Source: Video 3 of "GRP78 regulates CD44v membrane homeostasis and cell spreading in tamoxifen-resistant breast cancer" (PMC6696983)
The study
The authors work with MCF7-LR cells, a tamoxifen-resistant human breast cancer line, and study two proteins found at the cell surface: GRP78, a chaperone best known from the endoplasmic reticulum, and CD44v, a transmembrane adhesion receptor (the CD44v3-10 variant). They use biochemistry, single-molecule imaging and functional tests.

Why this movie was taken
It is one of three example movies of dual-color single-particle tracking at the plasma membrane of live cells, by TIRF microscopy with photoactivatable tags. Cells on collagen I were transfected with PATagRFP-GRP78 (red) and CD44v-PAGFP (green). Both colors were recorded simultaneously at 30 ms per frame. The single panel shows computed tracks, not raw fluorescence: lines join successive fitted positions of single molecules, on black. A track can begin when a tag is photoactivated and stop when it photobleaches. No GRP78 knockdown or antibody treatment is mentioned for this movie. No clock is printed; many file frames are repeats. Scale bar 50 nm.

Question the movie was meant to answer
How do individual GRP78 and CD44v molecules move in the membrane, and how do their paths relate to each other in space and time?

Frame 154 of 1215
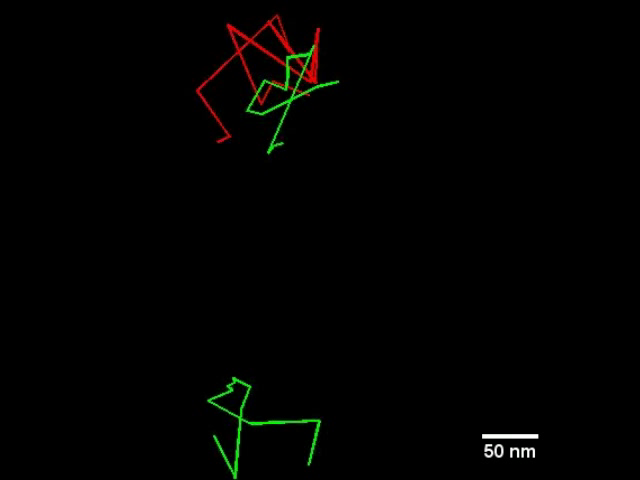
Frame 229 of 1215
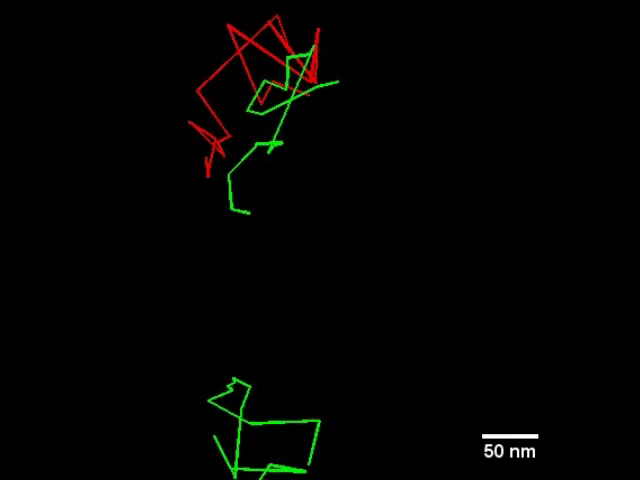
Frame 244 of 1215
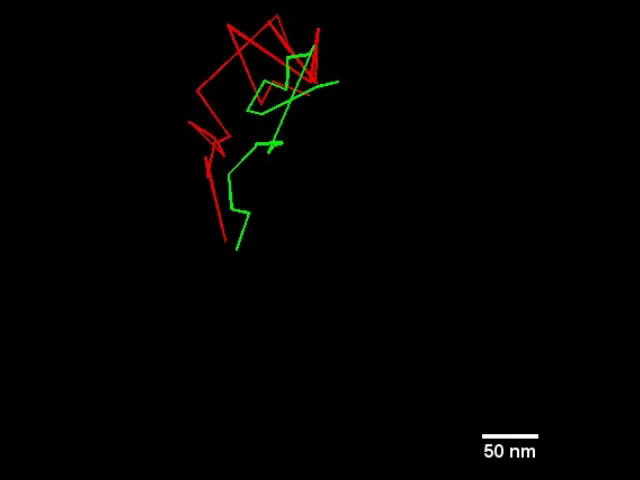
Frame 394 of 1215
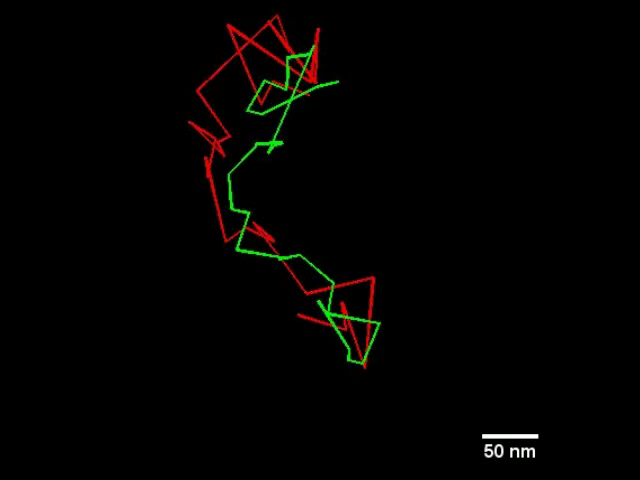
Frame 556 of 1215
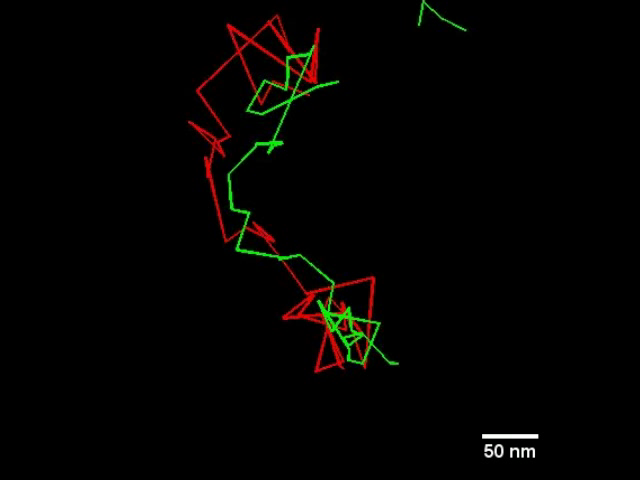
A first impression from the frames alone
GRP78 and CD44v converge, then follow the same bend into new ground. After separating by about 65 nm, the two molecules close to about 13 nm. Both then travel about 150–170 nm along similar curved paths, with the same sideways step and a sharp turn where their positions lie within about 5 nm. CD44v leads at first and GRP78 catches up, so this is not a rigid body sliding. A loose tether, rebinding or a moving shared domain would fit. It is the most extended shared path in the movie, but no third track was present during it, so stage or membrane movement is untested here.

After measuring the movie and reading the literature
One protein pair shares a bent path
In one filmed pair, GRP78 and CD44v follow the same bent path for about 170 nanometres, as the paper already shows; at other times 2 of 4 neighbouring CD44v tracks clearly take similar steps, so movement shared by a wider area could not be ruled out as the cause.

The decisive tests could not be run: no bystander is drawn during the bend, and the file offers no beads, random pairs, raw spots or interaction mutant. The cause is therefore untested.

GRP78 and CD44v were filmed to ask whether they travel together in the membrane. I traced one pair step by step; the movie changes once per 15 file frames.

The first reader's description holds for this one pair. Between about frames 214 and 379 GRP78 moves 187 nm and CD44v 167 nm around the same bend. Their paths lie 11.7 nm apart on average, against 94 nm for rotated and 34 nm for order-shuffled paths. Steps correlate at zero delay (0.55; 0.47 over the readable track), and separation stays bounded.

Some details are weaker. The approach to 12 nm lies between 61 and 50 nm, and the 4 nm meeting is also one frame; GRP78's error is about 20 nm per axis. Just before the bend the steps do not correlate (0.12). Much of CD44v's lead is a fixed colour offset; a one-step lag survives (p 0.007), in a window chosen afterwards.

Outside the bend, 4 of 4 neighbouring CD44v tracks correlate positively with the pair's CD44v, 2 of 4 significantly; pooled r is 0.50 over 32 displacements. GRP78 could be compared with two, and one was significant. Against a common motion, slopes are only 0.4-0.5 for the longer tracks, one large step opposes, and net displacements sometimes differ. Same-colour comparison also favours CD44v over noisier GRP78. The correlation may mean stage, cell or membrane movement, or secondary fits to one bright object, since 290 nm is near the first Airy ring. Some steps were read by hand.

Of two other movies, Video 2 shows a weaker shared journey (0.23, p 0.01) with a growing separation and partly poor tracing. Video 1 is too short. All are chosen examples without a negative control.

The source already presents this pair: Fig 3G right shows the bend, and the text calls it correlated diffusion and co-confinement. Methods describe colour alignment; I found no drift subtraction or random-pair test. Reviewers requested controls; the authors answered in text. The nearest other paper opened, PMC12834970, supports co-residency but cannot separate direct from indirect association.

So the shared path is real as drawn and already reported. What is left is a caution, from one pair and four short tracks: exclude common motion with beads before reading a tether into the bend.

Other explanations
1. Binding, tether or shared nanodomain (authors' reading), about 0.4 as main cause. For: in vitro binding, tight separation, long co-travel. Against: bystander correlation shows that correlated steps are not specific to the pair. Untested: mutant, antibody. 2. Stage, cell or membrane motion, about 0.3. For: bystander correlation; at frame 124 the pair and the one bystander present all move 62-100 nm or so, mainly downward. Against: slope only 0.4-0.5 (two larger tracks), one bystander step (frame 169) of about +66 nm opposes the pair, net displacements do not always match (last bystander -43,-73 against 0,-40 nm), and 170 nm in about 0.33 s is fast for slow drift. Untested in the bend. 3. One bright object seen in both cameras, bystanders being secondary fits, about 0.2. For: both tracks start at frame 1 and last about 2.4 s, long for photoactivatable proteins (general knowledge); fiducials were imaged in both channels; about 290 nm is near the first Airy ring at 525 nm, NA 1.49 (my calculation). Against: bystander steps are larger than the pair's; the panel limits visible distances; no raw images. If true, the bystanders are not an independent drift test. 4. Chance parallel walks, about 0.1: path nulls reject it, but the pair was selected from thousands of tracks, so those p values are too small.

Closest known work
PMC6696983 (source, opened): same pair and same conclusion of correlated diffusion. Left over: the bystander correlation, fixed colour offset and weak lag, which I did not find in the passages read. PMC12834970 (opened, keyword passages): same group, cites this tracking and supports co-residency by Airyscan; says imaging cannot decide direct or indirect association; no new tracking of the pair found. PMC7548125 (opened, keyword passages): CD44-spectrin picket fence alters bystander mobility; no GRP78 and no shared travel in the passages read. PMC3661486 (abstract only): multi-colour quantum-dot tracking as a method.

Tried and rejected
Leader-follower: mostly a fixed colour offset; mean lead p 0.13 against a rigid pair with whole-track noise, lag p 0.002, lag p 0.007 after offset removal, post hoc. First bystander estimate r 0.73 on 11 steps fell to 0.52 when three hand-read steps were added. That bystander against GRP78: 0.30, not significant; 0.14 without the jump on 11 steps. Without the jump the pair's own GRP78-CD44v correlation on those steps is only 0.13. GRP78 after step 57 not used because occlusion spoils tracing. The 300 nm one-step line at frame 841 looks like a linking jump and was left out. Convergence to 12 nm as an event: neighbours are 61 and 50 nm, a noise-sized dip.

